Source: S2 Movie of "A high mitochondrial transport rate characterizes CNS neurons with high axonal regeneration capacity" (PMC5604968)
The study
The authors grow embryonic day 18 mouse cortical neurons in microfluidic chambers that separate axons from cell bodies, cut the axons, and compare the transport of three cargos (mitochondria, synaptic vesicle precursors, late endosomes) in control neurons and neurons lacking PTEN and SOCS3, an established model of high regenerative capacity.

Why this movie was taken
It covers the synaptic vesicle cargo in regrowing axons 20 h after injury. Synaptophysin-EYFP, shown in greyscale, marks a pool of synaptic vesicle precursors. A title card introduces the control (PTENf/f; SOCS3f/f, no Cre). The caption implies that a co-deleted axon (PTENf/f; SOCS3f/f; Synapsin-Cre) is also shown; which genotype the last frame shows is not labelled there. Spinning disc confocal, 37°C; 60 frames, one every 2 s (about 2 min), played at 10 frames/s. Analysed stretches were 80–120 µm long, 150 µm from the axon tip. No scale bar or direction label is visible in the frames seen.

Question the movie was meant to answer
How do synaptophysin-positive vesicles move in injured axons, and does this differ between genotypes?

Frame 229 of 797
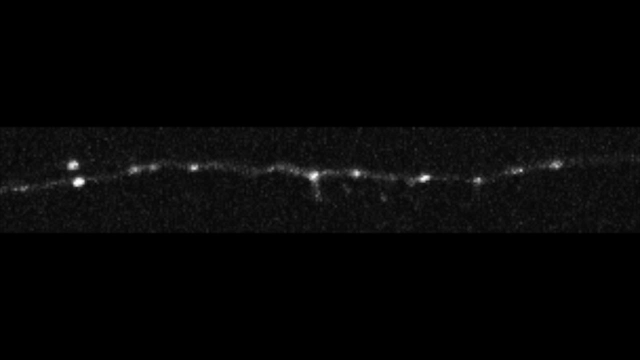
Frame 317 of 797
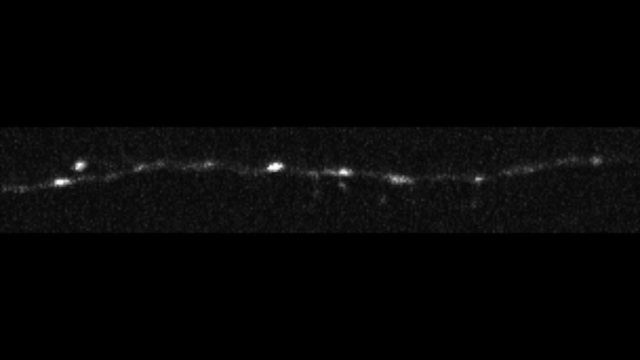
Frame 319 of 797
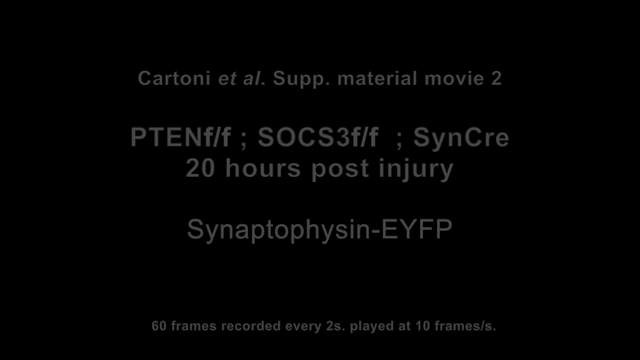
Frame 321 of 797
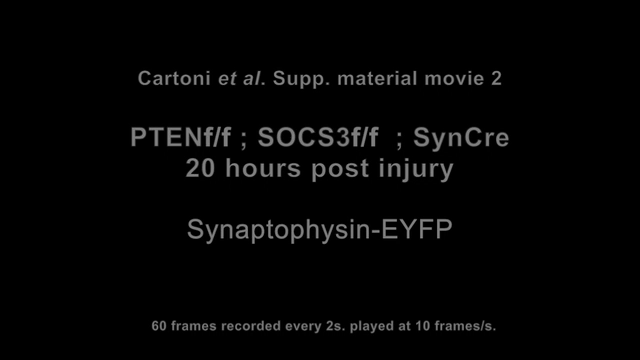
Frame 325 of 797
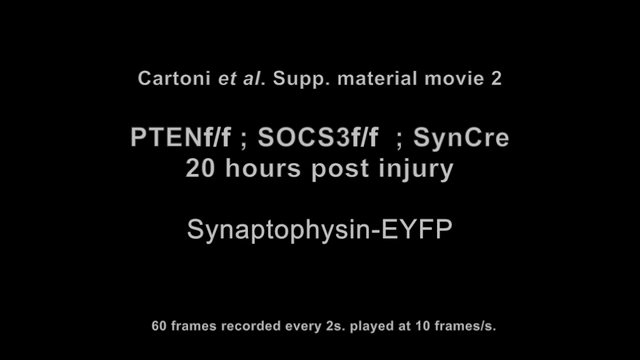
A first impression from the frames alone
A parked vesicle packet seems to dissolve into a long smear instead of leaving as a unit. Seen: this packet keeps one compact position through frames 139-234 (about 1 min). By frame 253, no more than about 13 s later, it is replaced by a diffuse, grainy band about 4-7 µm long, which is still there at 272, 291 and 311. In the same axon the mid-shaft cluster later moves almost whole. The notes describe restarts and merges but not this loss of cohesion. Inference: parked packets may be held together by a tether or a condensate-like scaffold that can be released, so that single precursors spread below the detection limit. That would be a different event from motor restart. Established knowledge: synaptic vesicle pools can be clustered by proteins such as synapsin. Nothing here shows that such a protein acts at this site.

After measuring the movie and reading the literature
A parked vesicle packet loosens into a smear
In one regrowing mouse axon, one of nine bright clumps of synaptic vesicle precursors that were followed shifted by about 1.5 µm and loosened over about 20 s into a faint 4–5 µm band that kept most of its fluorescence, instead of leaving as a unit.

What cannot be tested comes first. No scaffold protein or axon volume is imaged, and one event in one axon cannot give a cause. What is seen is that 1 of 9 spots followed lost cohesion without leaving.

I reduced the file to its 60 distinct images and traced the axon. For about 70 s the packet is a compact spot, 1.6 µm wide, about 21 µm from the mid-shaft cluster. At images 36-37 it steps about 1.4 µm right. It is smeared at frame 253, compact again around frames 256-264, and only then spreads lastingly, to 3.7 and 4.5 µm, its peak down by more than half. One binning shows partial narrowing in the last 12 s.

The suggested test was local fluorescence. The 9 µm window does not empty. Excess over the shaft, corrected for axon-wide change, is 1.28, 1.00 and then 0.75 of its starting value. A clean departure in the Rab7 movie leaves 0.01-0.13 by the same detector, which gives 0.74-0.76 here. Retention is partial: late excess is about 0.59 of its maximum.

A smaller neighbour loses about 2,250 units just as the packet gains about 1,900, and some seconds later about 2,000 appear in the window to the right. Each step exceeds those in the same window at other times. So a small arrival and a small exit are likely. Whether arrival loosened the packet is another matter: of four arrivals measured in this axon, one was followed by this smear, one by a split into two spots, and two by packets that stayed compact. A weaker smear at x280 had no recent arrival.

Focus loss is unlikely, since spots on both sides kept their peaks, though the transverse width is ambiguous. Spreading inside a pre-existing wide segment remains open. The other movies carry different cargos and show no such event.

The interpretation is therefore partly supported. Loss of cohesion is distinct from departure; a tether or condensate is untested, and a loose group of carriers needs neither.

The source paper mentions vesicle aggregates but not their break-up. It plots the event: Fig 3D's lower kymograph is this axon, labelled SynCre there and control in the movie. The genotype is unresolved and should not be used.

In print, synaptophysin puncta that split, vanish and redistribute are known in developing GABAergic axons, and precursors are aggregates of many vesicles. This is one more case, in a regrowing axon.

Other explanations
1) Packet leaves and unrelated dim packets arrive (the first reader's refuter). Against: the window does not empty and no comparable incoming tracks appear in the kymograph. For: one small arrival and one small exit occur, and late excess is only about 0.59 of its maximum. 0.07.
2) Focus or tilt. Against: neighbours on both sides stayed bright, and the packet moved before spreading. For: transverse widening, ambiguous because the dim shaft is equally wide. 0.07.
3) The packet entered a pre-existing wide segment and spread inside it, no scaffold lost. For: the band stays within about x190-222 and matches the shaft's transverse width. Not testable here without a volume channel. 0.3; compatible with the best explanation.
4) Motion blur of a jittering compact packet. May explain image 38. Against: the spread lasts about 36 s. For: one binning shows partial re-narrowing at the end. 0.08.
5) Exocytosis and membrane diffusion of synaptophysin-EYFP: no pH reporter, not excluded. 0.06.
6) Bleaching: cannot widen a spot; axon-wide loss was 3%.

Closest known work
Nearest opened: PMC3512030 (passages). Syn-GFP puncta in developing GABAergic axons move as packets, disappear, appear and split; the authors propose recruiting and dispersing of vesicle pools among nearby sites, and cofilin S3A increases splitting into smaller mobile packets. Same: loss and splitting of synaptophysin puncta with redistribution to neighbours. Differs: slice culture, GABAergic, uninjured, 20 s or slower. Left as new: only the 2-s sequence (shift, loosening, most signal kept within about 9 µm) in one cut, regrowing cortical axon.
PMC7578807 (opened): puncta of recycling vesicles merge or split; freed vesicles make about 1 µm actin-based bouts linked by free diffusion; synapsin phosphorylation disperses clusters. Differs: recycling vesicles.
PMC6971973 (opened): EM of axonal aggregates 0.2-2 µm long of many pleomorphic vesicles; no dynamics.
PMC3103415 (opened): carriers share pause sites and pause more when another vesicle is present; no dispersal in the passages read.
PMC6861006 (opened): superpool size depends on weak clustering interactions. PMC7873188 (opened): stalled aggregates and microtubule ends.
Search entries only: PMC10593750, PMC7801664 (synapsin condensates).

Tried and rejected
Merger as a general trigger: 2 of 4 measured arrivals were followed by stable compact packets, so I lowered it. Gaussian fits with free baseline absorbed shaft signal (area 6,500 to 12,000); window sums used instead. Second-moment widths were dominated by noise. No diffusion constant given, since displacement preceded the spread. Image correlation of the band was inconclusive. x280 and x138 were not counted as clear repeats. The first crop missed the axon.

